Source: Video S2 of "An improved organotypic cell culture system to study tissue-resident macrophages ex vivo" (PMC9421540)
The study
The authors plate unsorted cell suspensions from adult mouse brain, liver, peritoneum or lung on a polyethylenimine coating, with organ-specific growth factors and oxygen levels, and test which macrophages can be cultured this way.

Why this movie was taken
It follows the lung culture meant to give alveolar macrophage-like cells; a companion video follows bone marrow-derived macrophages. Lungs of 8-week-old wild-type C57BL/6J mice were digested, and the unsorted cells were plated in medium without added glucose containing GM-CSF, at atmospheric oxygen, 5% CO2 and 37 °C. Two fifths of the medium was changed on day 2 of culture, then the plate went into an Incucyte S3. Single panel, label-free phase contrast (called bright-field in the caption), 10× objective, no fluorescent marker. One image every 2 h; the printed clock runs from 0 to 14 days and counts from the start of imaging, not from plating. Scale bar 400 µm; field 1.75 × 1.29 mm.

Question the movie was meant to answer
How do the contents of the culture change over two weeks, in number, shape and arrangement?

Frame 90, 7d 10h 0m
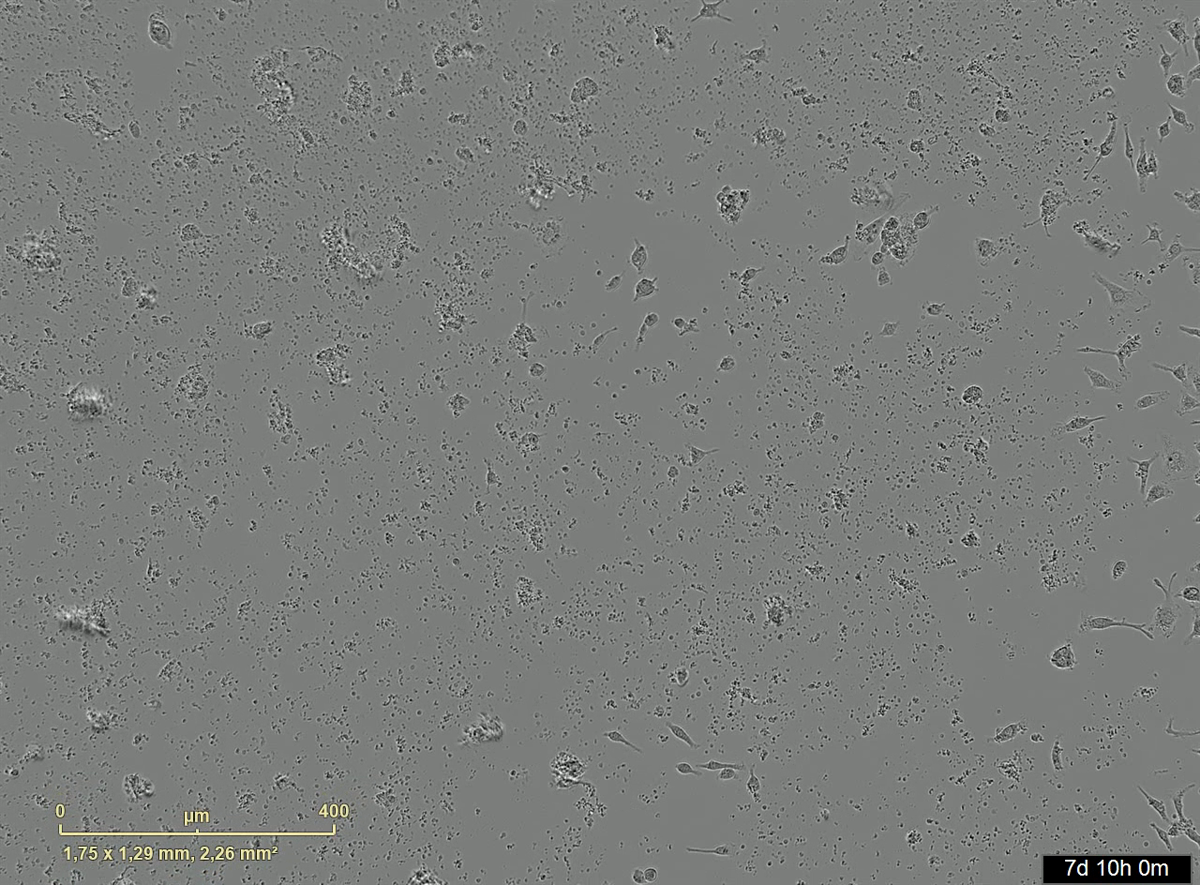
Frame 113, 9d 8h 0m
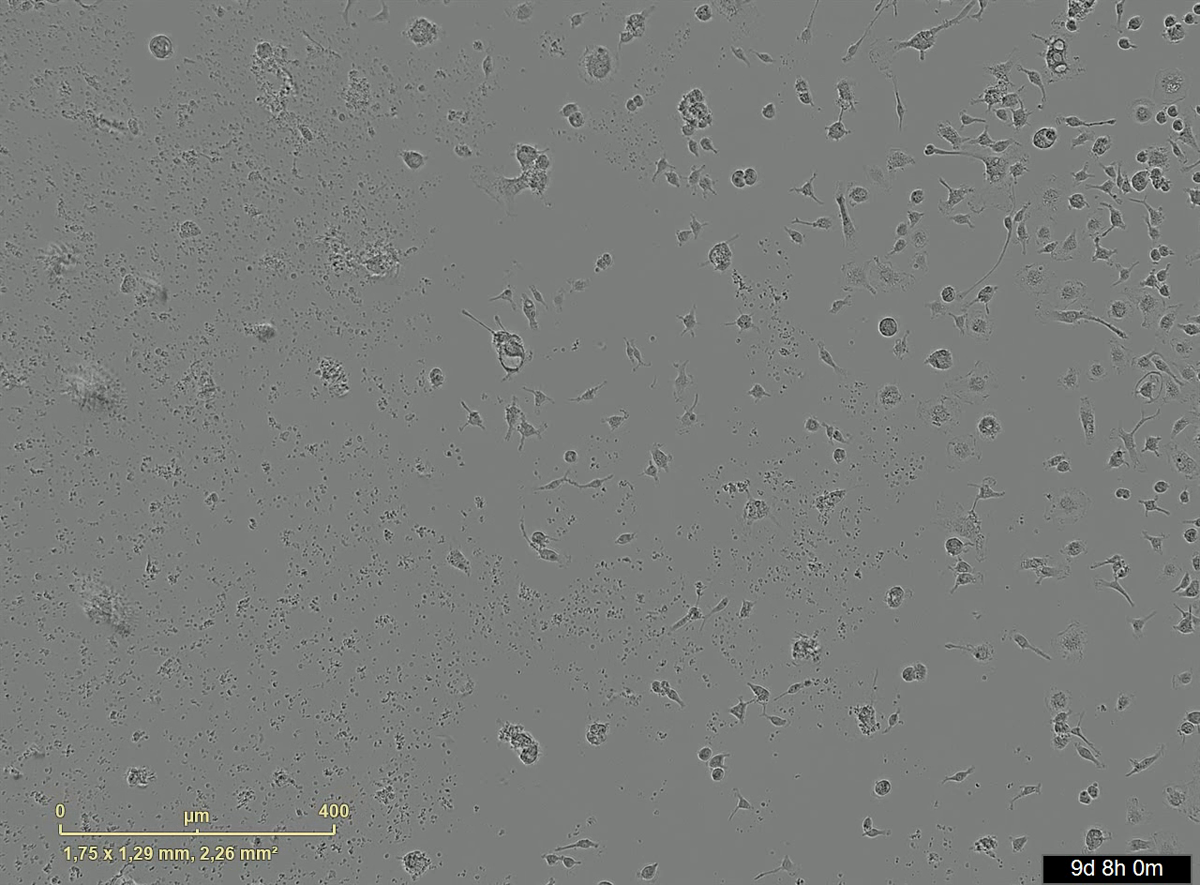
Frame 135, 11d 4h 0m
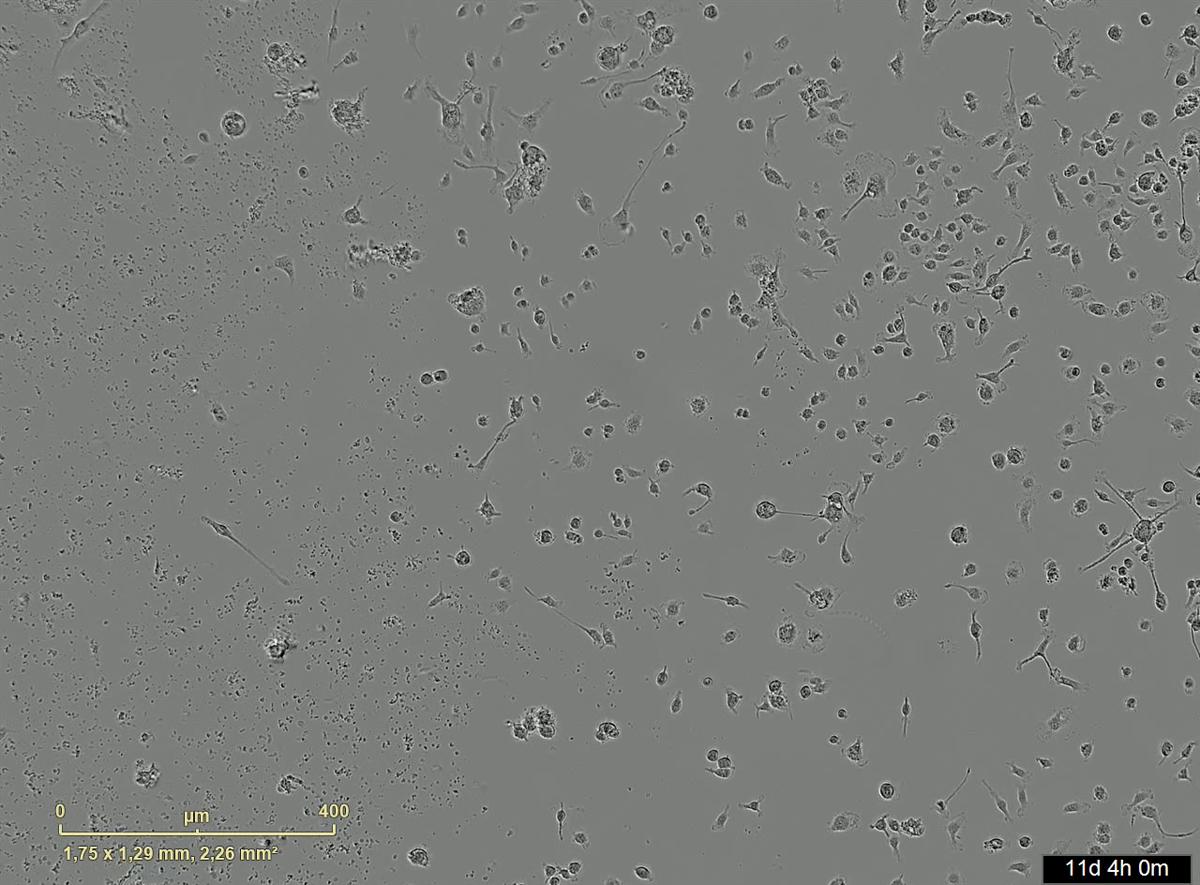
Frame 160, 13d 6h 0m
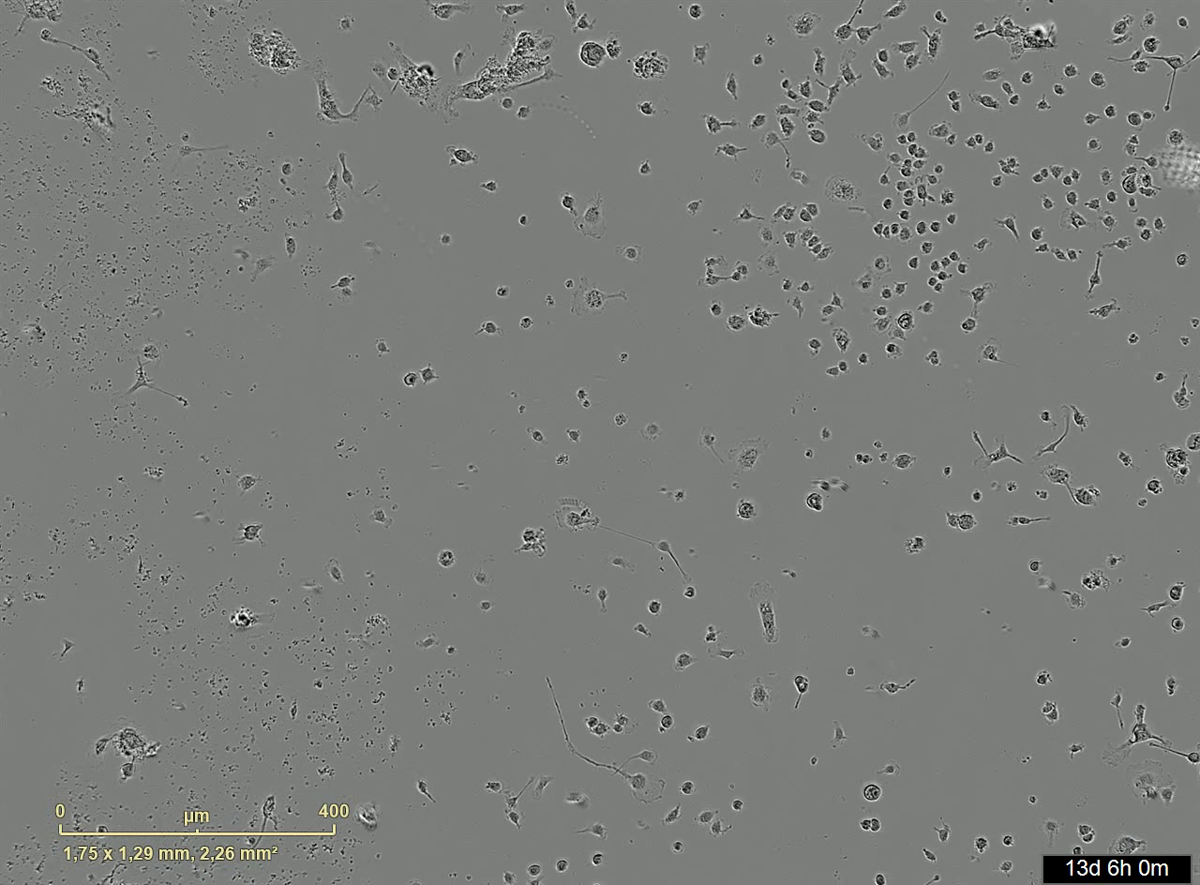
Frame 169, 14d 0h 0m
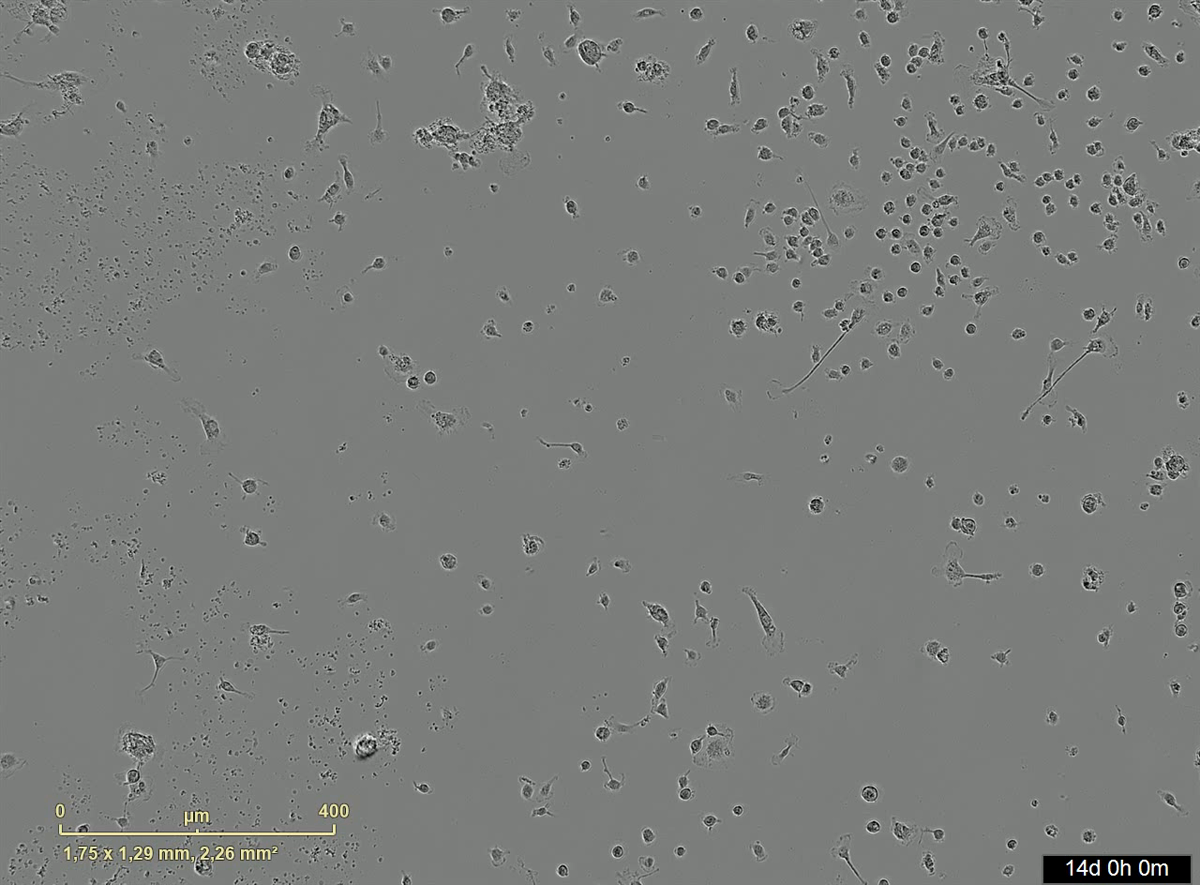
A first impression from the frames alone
Cell size and spreading may follow distance to remaining debris: larger granular cells near it, small compact cells on cleared ground. From about 10d 0h many of the largest discs and granular cells lie in mid-culture or near the remaining deposit and clumps, while cells on long-cleared outer ground become small and compact and keep that form to 14d. The notes explain compaction by density or depletion but do not relate it to distance from food. Inference: cells may enlarge while ingesting residue and shrink or round up after digesting it, giving a spatial record of feeding history. Density changes along the same direction and could explain the pattern instead.

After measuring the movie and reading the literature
Only rare giant macrophages favour leftover debris
In one two-week lung macrophage culture, typical cell size was the same near and far from remaining debris, while a small minority of giant or debris-stuffed cells and clumps was commoner near it.

The test that would settle the claim, feeding labelled debris to compact cells and following them, cannot be done on this movie. It has no marker, one field and a 2 h interval, and the companion bone-marrow movie has no lasting debris margin. What can be asked is whether size follows distance to debris. For typical cells it does not; for a rare tail it does, weakly.

I segmented cells, separated them from debris, and measured distance to the main deposit in seven frames from 10 to 14 d. The classifier had been trained on position and so could discard real cells near the deposit. I relabelled the larger rejected objects with position hidden and repeated the analysis. In 2124 detections the size-distance correlation is 0.03 (-0.04 to 0.10), and medians from inside the deposit outward are 512, 506, 473, 518 and 510 square micrometres. A 20% trend imposed on the measured areas was detectable from 10 d, using the earlier distance map. That same map gave a very small late trend in the reader's direction (-0.05), which I report against my reading.

The reader's eye was drawn to something real. Single large cells are 17 of 227 detections on the deposit, 12 of 171 within 100 micrometres, but 16 of 1181 beyond 450; granular clumps lean the same way. Those places are also thinly populated. With density in the model the odds fall 0.89-fold per 100 micrometres (0.78-0.98), although the interval reached 1 before relabelling, and density itself is strong: 0.52 per five neighbours (0.34-0.83). The same cells recur between frames, the pattern is not monotonic, and stuck debris can enlarge outlines.

Time does not show a digestion front. At 10 d cells far from debris had the larger median (694 against 578), two days' worth of frames earlier ground was too debris-covered to compare, and by frame 129 both groups were near 500. Cleared outer ground first held broad flat cells, later small round ones. One giant disc kept its radius on cleared ground from frame 137 to 169. Bone-marrow cells too were smallest when most numerous, but proliferation, crowding and medium depletion are not separated here.

The paper already ties granularity to debris clearance in these videos. Debris-loaded macrophages that swell and revert are known in zebrafish, and rounding at high density in human macrophages. What remains is a few giant cells and clumps near leftovers in one field, with cause unknown.

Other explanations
1. Whole-population swelling on debris and shrinking after digestion (first reader): about 5%. For: late any-debris correlation -0.05; large tail near the margin. Against: flat medians, at 10d far cells were larger (694 v 578), common decline, 1 giant disc that did not visibly shrink in 2.7 d. 
2. A gorged, fused or clumped minority retained near debris: about 50% as the cause of the tail; compatible with the best explanation. For: adjusted odds ratio excludes 1 after rescue; low-density near/far counts lean the same way in every frame; clumps with attached cells last to 14d. Against: interval reached 1 before rescue; distance pattern not monotonic; few recurring objects; no marker. 
3. Low local density alone makes the tail: about 25%. For: odds ratio per 5 neighbours 0.52 (0.34-0.83). Against: distance effect persists after adjustment; density and distance are correlated (r 0.61), so the split is fragile. 
4. Segmentation: about 20% for the tail. Debris sticking to cells inflates them near the deposit, and label masks left some debris visible; merged cells (109 of 214 large objects) hide large cells in the crowd; pale lamellae and some flat cells are missed (the rescued flat cells of 600-1200 um2 lay mostly 400-850 um away, the rescued clumps mostly on the deposit). 
5. Focus or drift: about 5% for size (comparisons are within frame), more for granularity.

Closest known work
Nearest: PMC4819607 (opened): zebrafish wild-type macrophages become vacuolated after taking up debris and revert within about 4 h; with failed digestion they stay enlarged, discoid and immotile; smokers' alveolar macrophages hold enlarged lysosomes. Same idea of load altering form; here no uptake is visible, no reversion shown, different system. 
PMC9421540 (source, opened): links granularity in these cultures to debris clearance; no spatial test. 
PMC9800520 (opened): human iPSC macrophages elongated at low density, more rounded at high density; supports the density rival, no debris. 
PMC7428013 (opened): Drosophila macrophages facing excess apoptotic cells become vacuolated, with perturbed migration. 
Not opened: PMC7612538 (uneven engulfment load in Drosophila), title and abstract only. 
Left as new: only the position and persistence of a few giant cells and clumps in this one field.

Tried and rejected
Local-texture threshold merged debris into sheets; dropped. Gradient segmentation plus watershed kept. Any-debris distance rejected for the main test because specks in cell clumps made false debris islands; replaced by distance to the left deposit. Raw large-area tail rejected because half were merged cells. Position-trained classifier found to bias against cells near the deposit; rejected objects relabelled and the analysis repeated, which moved the tail odds ratio from 0.91 (0.82-1.01) to 0.89 (0.78-0.98) and left the median flat. Automatic track of the giant disc before frame 133 and in border frames discarded. Lenient-threshold footprint per cell not relied on because contrast varies and early values include debris. Frame-level p-values not used; block bootstrap does not remove dependence on one field. All hand labels by one reader.

